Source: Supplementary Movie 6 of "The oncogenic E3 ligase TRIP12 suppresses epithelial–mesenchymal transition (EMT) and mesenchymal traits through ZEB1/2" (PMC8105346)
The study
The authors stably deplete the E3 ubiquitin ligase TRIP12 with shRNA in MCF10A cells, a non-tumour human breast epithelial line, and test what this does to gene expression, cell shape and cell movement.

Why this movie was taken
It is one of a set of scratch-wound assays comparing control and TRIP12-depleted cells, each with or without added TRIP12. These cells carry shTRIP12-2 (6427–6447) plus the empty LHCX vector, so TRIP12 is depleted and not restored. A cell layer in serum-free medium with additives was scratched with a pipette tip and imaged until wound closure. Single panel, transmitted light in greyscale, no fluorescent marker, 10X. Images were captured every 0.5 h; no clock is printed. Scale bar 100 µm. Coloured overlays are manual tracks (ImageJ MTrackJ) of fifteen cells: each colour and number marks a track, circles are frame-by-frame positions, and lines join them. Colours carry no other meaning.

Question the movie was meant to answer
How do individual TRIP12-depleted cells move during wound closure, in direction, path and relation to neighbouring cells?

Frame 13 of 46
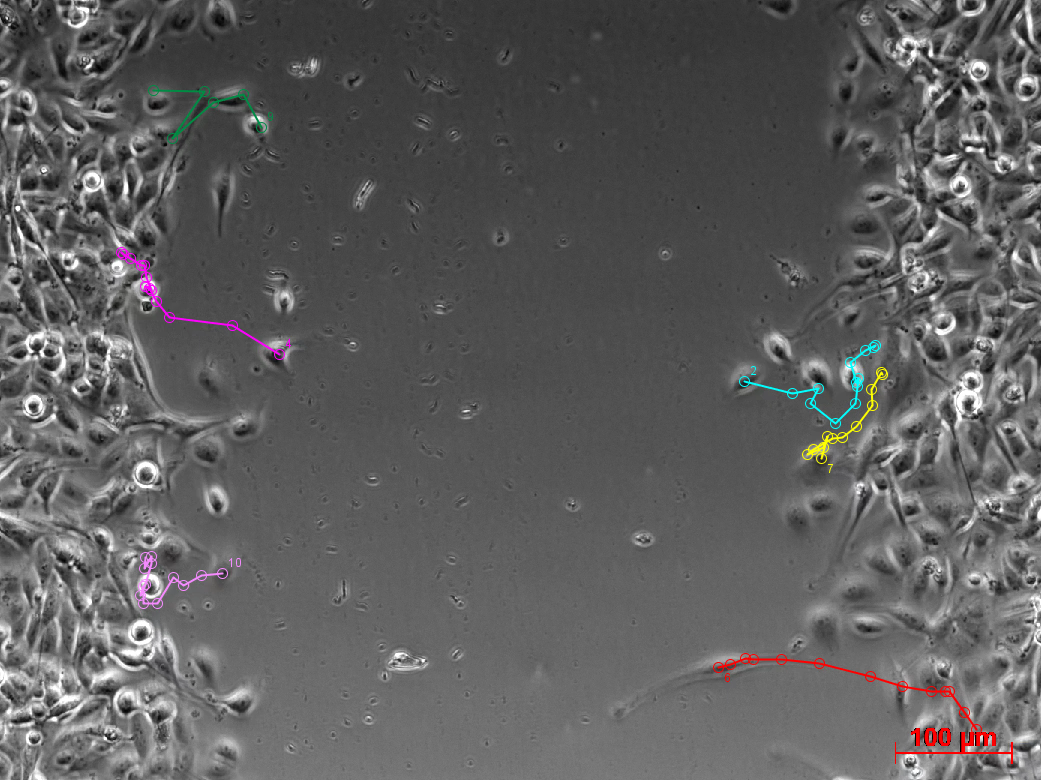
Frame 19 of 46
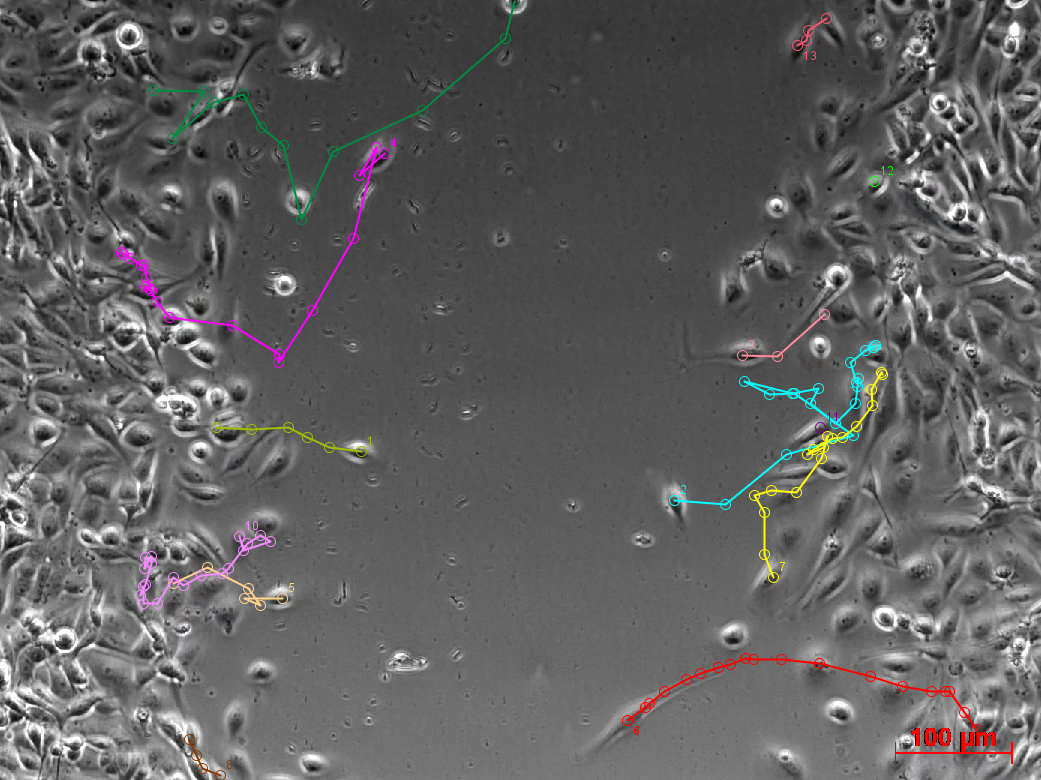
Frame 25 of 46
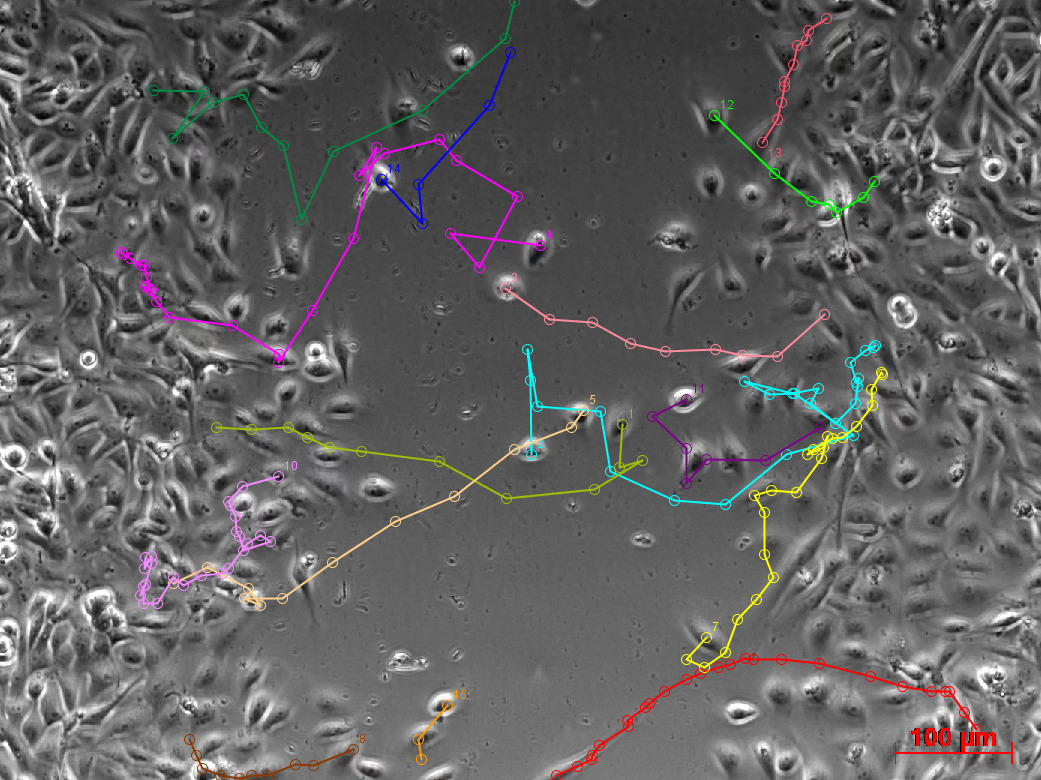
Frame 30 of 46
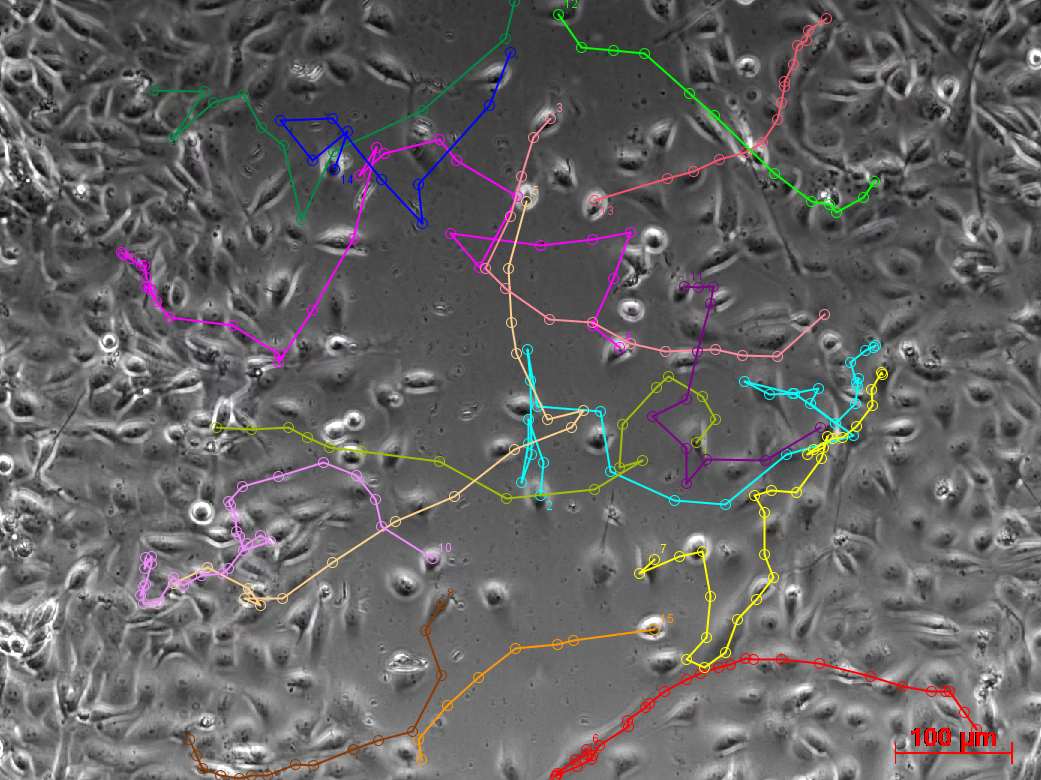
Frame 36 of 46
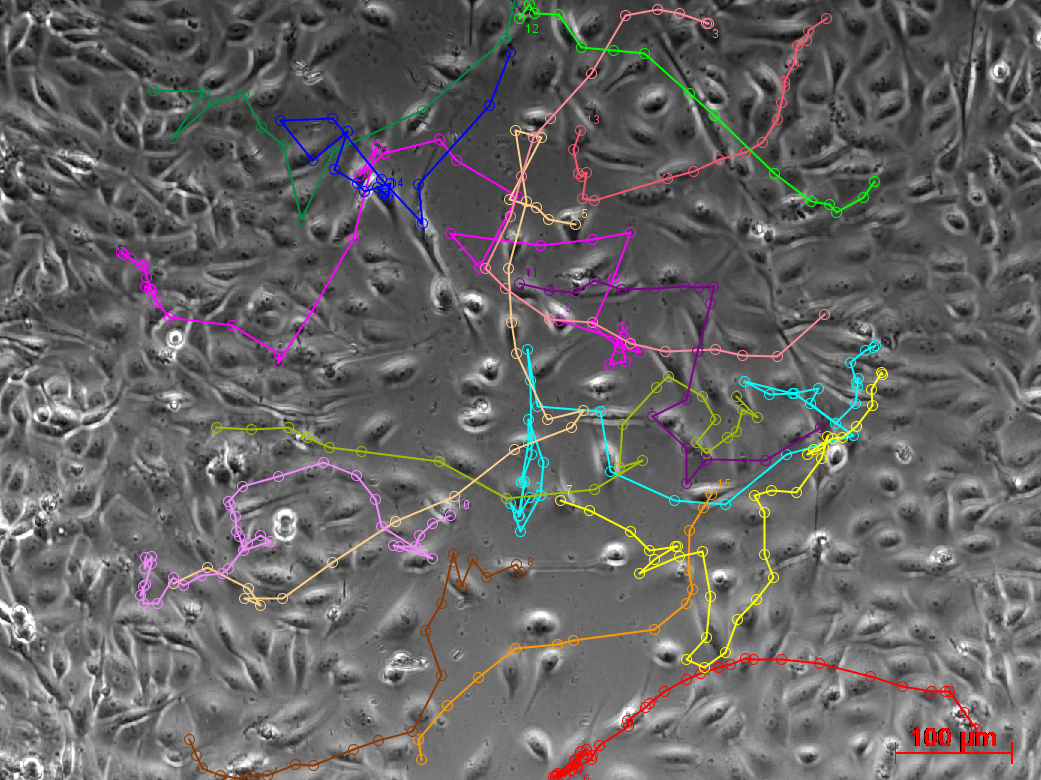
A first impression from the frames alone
Supposedly independent cells often reuse each other's routes, sometimes hours later and in reverse. Seen: cell 5 shares part of 10's path. Cell 11 leaves the right bank within roughly 20 µm of the first stretch of cell 2's exit path, about 1-1.5 h after it. Cell 3 runs along the wound midline (about frames 26-29), and cell 5 runs up nearly the same line about an hour later (28-31). Cell 10 ends moving along the diagonal that 5 had taken hours before, and cell 15 travels the 2/11 exit corridor backward into the right bank (36-46). Known: crawling cells can leave adhesive or matrix footprints that later cells follow. Inference: cells with weak junctions may still be coordinated indirectly, through modified substrate. The notes read the paths only as independent, so this would be a hidden form of coordination. Alternatives are chance crossing in a crowded field, hand-picking of tracks, identity swaps, or a groove left by the tip.

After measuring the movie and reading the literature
Shared cell routes are not beyond chance
In this wound movie of TRIP12-depleted cells some tracked cells retrace lines that other cells took hours earlier, but randomly shifted tracks overlap about as much, so trail-following is not needed to explain it, although a weak effect could be missed.

When MCF10A cells lose TRIP12 they leave the wound edge as fast single cells. The first reader noticed that several tracked cells run along lines another cell had used, sometimes hours before and backwards, and asked whether cells lay down a trail.

What cannot be settled comes first. No matrix stain or block was made, so a trail itself is untested. Only fifteen hand-picked cells are tracked, and my test sees only strong following: four to six planted followers of fifteen stand clearly apart, while unplanted backgrounds reached z 2.5.

The overlaps are there. I recovered the tracks from the overlay; their mean speed, 50.8 µm/h, agrees with Fig. 4d. Twenty-four of 210 ordered pairs share more than 20 µm. Cell 10 ends on cell 5's diagonal for 149 µm at a median 6 µm, 6.5-10.4 h later; cell 15 goes back along cell 2's exit for 145 µm at 5 µm; cell 5 runs near cell 3's path 1-2.7 h later. The 11/2 and 5/10 cases are about 30 µm parallel each.

They are not in significant excess. In 0 of 18 comparisons does this movie exceed tracks slid along the wound or shifted 30-68 µm, and 0 of 54 do in three other tracked movies. Parallel reuse is 1580 µm against 1979±386 and 1764±351. Some results lean the other way without significance: alignment with old paths is above the surrogate mean in 6 of 6 comparisons (best p=0.095), the five longest runs are somewhat long (p=0.12 and 0.17), and alignment in the rescue reaches p=0.055. If the authors chose well-spaced cells, that would also hide some reuse.

The untracked twin gives a second view. In frames 15-27 newly occupied ground lay on already visited ground more often than expected in 5 frames and less often in 8. By frame 34 about 92% of the gap had been visited, and other cells had lain on parts of the 5/10 diagonal between the two passages. Cell 2's route passes through an ambiguous step at frames 15-16, which I also misread by one node. Cell 5 may have started from a site on 10's path.

Chance crossing in a small field is the best explanation, perhaps with crowding late on. Trails are known in MDCK (PMC8257581) and malignant MCF10CA cells (PMC9091308), so a weak effect is possible, but this movie does not require it. The paper already notes "frequent overlapping tracks" as disorder.

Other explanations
1. Footprint following (deposited matrix), about 8%. Established elsewhere (PMC8257581, opened). For: long tight cases and weakly positive alignment (p=0.095-0.335 here; 0.055 at best in the rescue). Against: no excess length, no consistent population preference (5 of 13 frames above, 8 below). Weak effects, or a few cells, would be missed.

2. Crowding or lane guidance late in closure, about 12%. Cells 10 and 15 retrace when about half the gap is occupied (0.53 at frame 34). Not separable from chance here.

3. Identity error in the manual tracks. Between frames 15 and 16 track 2 jumps from one of two touching cells to a cell near (853,436). A swap is possible; a fast real move is not excluded. It would not remove the spatial overlap. Not checked for the other tracks throughout.

4. Shared start site. Track 5 appears at frame 14 beside the place where a rounded cell sat in frames 11-13, on 10's earlier path. A division there is inferred, not shown. It concerns only 5 on 10.

5. Scratch groove. None seen by eye along the midline lines in the untracked twin; reused lines run in several directions while the scratch was vertical. Unlikely.

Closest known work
Nearest: PMC8257581 (opened at search passages). Isolated MDCK, Caco2 and some RPE1 cells leave footprints that bias later motion; fibronectin and laminin were stained for MDCK. Same: old paths guide cells. Differs: patterned and conditioned substrates, measured effect.

PMC9091308 (opened at search passages): malignant MCF10CA cells form hyaluronan-coated, vesicle-rich trails that followers use; normal MCF10A are less coordinated, and hyaluronidase attenuates it. Same: MCF10 series, leader-follower routes. Differs: malignant line, stain and perturbation.

PMC8105346 (source, opened at search passages): already describes overlapping, random tracks.

Left as new: nothing positive. What is added is a numerical check that the overlaps in these hand-picked tracks are not beyond chance. A search for TRIP12 and trajectories found no other paper on this point (titles only).

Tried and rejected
- MOESM2 as the untracked copy: it is another field with its own tracks. MOESM5 is the twin.
- First digitisers by colour distance missed thin antialiased circles, and one had a parameter error. Replaced in a check.
- First surrogate script returned nothing; rewritten.
- Three lag ranges, three measures, two surrogates in four movies: 0 of 72 comparisons significant for excess.
- Population occupancy: no consistent preference, 5 of 13 frames above and 8 below.
- Not rerun after finding the misread node of track 2; no calls were left.

